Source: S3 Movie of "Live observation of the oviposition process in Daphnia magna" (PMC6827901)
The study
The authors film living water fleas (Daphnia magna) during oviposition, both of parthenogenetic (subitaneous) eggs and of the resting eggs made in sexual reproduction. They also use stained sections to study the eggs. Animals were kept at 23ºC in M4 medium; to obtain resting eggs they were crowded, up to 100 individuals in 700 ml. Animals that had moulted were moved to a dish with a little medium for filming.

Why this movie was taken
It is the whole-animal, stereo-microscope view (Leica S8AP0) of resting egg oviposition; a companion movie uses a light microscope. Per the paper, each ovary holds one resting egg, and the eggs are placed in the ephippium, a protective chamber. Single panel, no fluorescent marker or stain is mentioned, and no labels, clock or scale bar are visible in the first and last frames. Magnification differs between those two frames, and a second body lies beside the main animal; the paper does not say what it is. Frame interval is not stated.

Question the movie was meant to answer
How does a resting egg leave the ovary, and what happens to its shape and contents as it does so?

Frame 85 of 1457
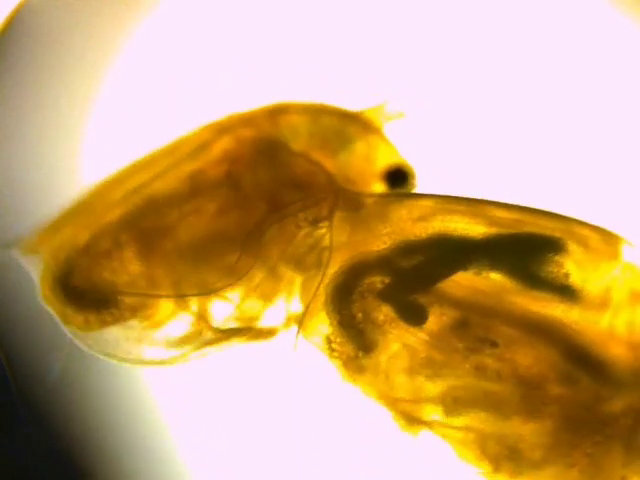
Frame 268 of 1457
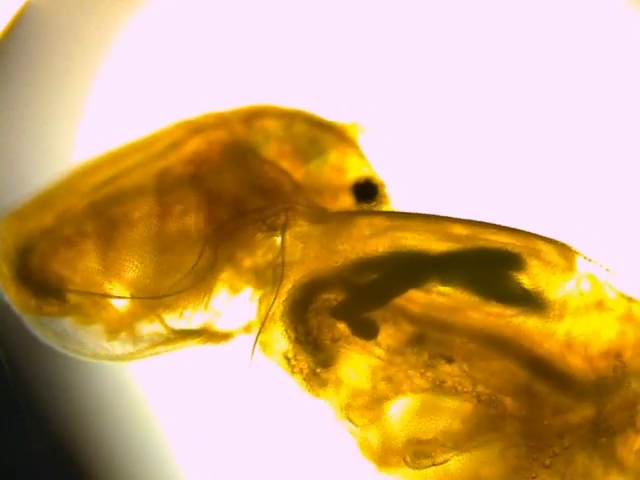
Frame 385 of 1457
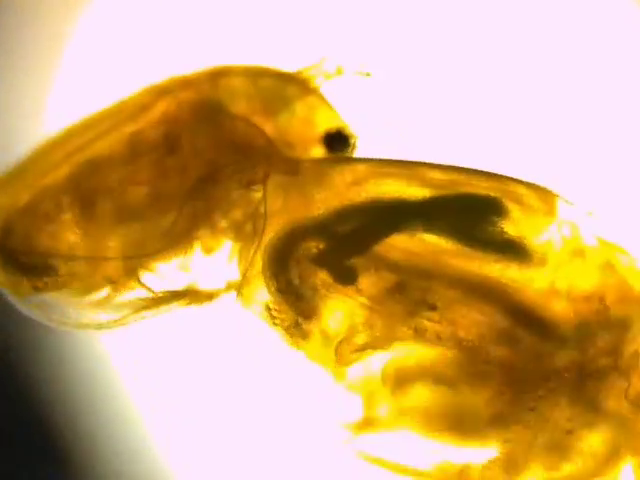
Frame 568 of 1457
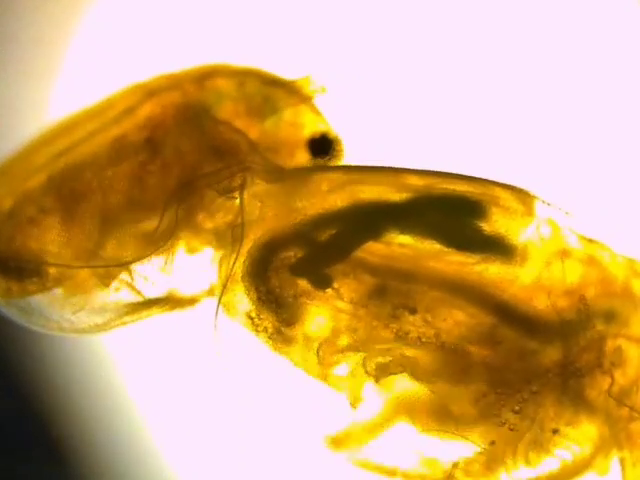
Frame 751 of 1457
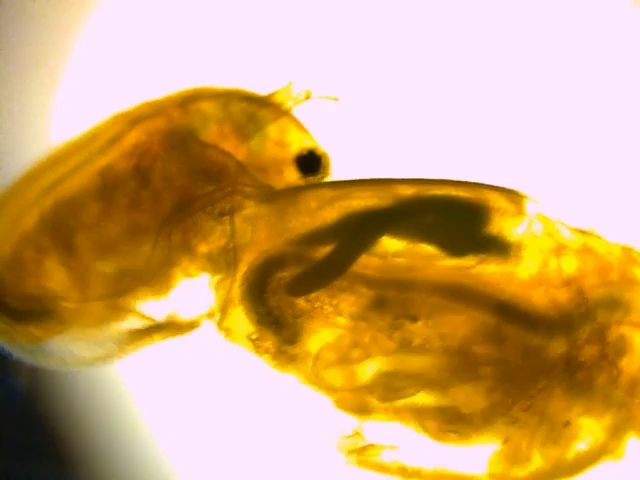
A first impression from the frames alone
The male's movement changes type soon after the ovary empties, from brief strokes to full-trunk curls. Frames: up to about 790 the neighbour's gut lies near the rear corner of its carapace and it makes only occasional postabdominal strokes. The first tight forward curl appears at about 832, after the knob is gone by about 736-749. Full curls recur at 862-874, 998, 1054, 1111, 1156, 1289 and 1372, densest at 1072-1246. Inference: the male may switch motor programme in response to a cue linked to completed laying, such as ovulation fluid, egg contact or a change in the female's posture. This is one pair, so the timing could be coincidence, handling or rising agitation.

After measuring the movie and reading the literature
Clinging water flea starts curling after egg-laying
In the one pair of water fleas filmed, the smaller animal clinging to the female made no full body curl in the scorable film until about three seconds after the female's visible ovary emptied, and then made ten curls in under half a minute; one pair cannot show that the laying caused it.

The tests that would show laying triggers this behaviour cannot be run here. There is one pair, one change and no control: no already-laid female, no non-laying female, and no second animal in the other three movies.

Sexual eggs of Daphnia must be fertilised, so a male clasping a laying female has reason to time his effort. This movie, made to show a resting egg leaving the ovary, also films a smaller animal clinging to the female's rear. It is probably a male, judged by size, position and a long filament at the junction; that is inference.

What is seen holds up. The visible ovary's last dark knob is present at frame 733 and gone at 736. In 240 measured frames before 811, the clinging animal's trunk reach stayed at about 16 eye diameters or more. From 811 it fell to 10-12.6 in ten bouts, each shortening it by 21-33%, matching curls visible by eye. The body folds forward, holds, and re-extends, often with a kick. The paper's clock implies a lag near 3 s.

Three measurements speak against a clean switch. Two weak flexions of about 10% precede emptying, near 289 and 622. Outward strokes occur before emptying too. The uncurled reach declines through the film; against a running baseline the contrast remains but narrows, 0.87 at lowest before against 0.69-0.79 in the bouts. The change is a sharp rise in depth and rate of a movement already present weakly.

Artefacts do not explain it. The pair's large turn follows the first curl, and zooming starts near 1048. Small shifts and refocusing before 811 are uncontrolled.

The best reading is copulatory effort, about 60%. La et al. describe Daphnia obtusa males trying to insert the abdominal claw into the female's carapace, with a legend naming freshly ovulated eggs. Here no insertion or sperm is resolved and the kicks swing clear of the female, so struggling or cleaning stays open.

The cause is untested. Rising effort with time fits at least as well as a laying cue, and La et al. saw insertion movements on asexual females and another species, so laying is not required.

Fig 3, the only figure of this experiment, crops the neighbour out and stops at emptying. My searches found copulation described but no time course against emptying; they reach only open papers, so absence is weak evidence. What is left as new is timing and rhythm in one pair.

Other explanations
1) Rising effort or agitation with time, unrelated to laying (about 50% as cause of the timing). For: 10% flexions at 275-289 and 598-622, then 21-33% from 811; falling uncurled reach through the film; insertion without laying in La et al. Against: the step at 811 is abrupt. 2) Struggle, cleaning kicks or attempts to detach (about 30% as the nature of the movement). For: kicks swing outwards; similar strokes occur before emptying. Against: the fold is held and repeated while the animal stays attached to the last frame. 3) Female posture or handling as trigger (about 15%). Against: egg-mass axis is about -7 degrees over 600-810, -7.6 at 811-840, -12 at 862-895, -25 at 900-990, so the large turn follows the first curl; zooming starts near 1048. For: refocusing and small shifts before 811 (e.g. 763), and eye position drifting from about 760, are uncontrolled. 4) Framing or focus artefact (under 3%): the eye-to-edge distance leaves room to see a curl before 811, and the same measure finds all ten curls seen by eye; very short curls between kept frames could be missed. 5) Defecation or cramp under thin water and strong light: not tested, low.

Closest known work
Nearest: PMC4128813 (La et al. 2014, D. obtusa; text passages opened; its figures not viewed). Same: attached male, abdominal insertion attempts, a female with freshly ovulated sexual eggs. Differs: no time course of the movement against ovary emptying; says receptiveness and species of the female are not critical to copulation; sexual females were contacted more often (22.7 against 6.5) but not for longer. Left as new: only the timing and rhythm of curls relative to emptying, in one D. magna pair. PMC4863008 (D. magna, 2016; passages opened): mating frequency and copulation duration, with mated females then incubated until they laid; no postabdominal record in the passages read. PMC5023733 (passages opened): sperm released on opening the carapace; no mating movement in the passages read. PMC9360664 (passages opened): nothing on copulation returned. Work on fertilization in the Daphnia brood pouch is recalled only; searches did not find it.

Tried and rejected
Trunk brown area was a poor curl index because it drifts with zoom and lighting; replaced by eye-to-trunk reach. The automatic slope of the male's back failed at zoomed-out frames (near 1070-1160 and 1255) and is not used. A running-baseline score was tried as a check: it keeps the before/after difference but narrows it. Repeats were looked for in S1, S2 and S4: no pair present. Framing, zoom and the pair's large turn were tested as causes of the onset and found unlikely. No significance test is given: one pair, one change, and the comparison was chosen after seeing the film.

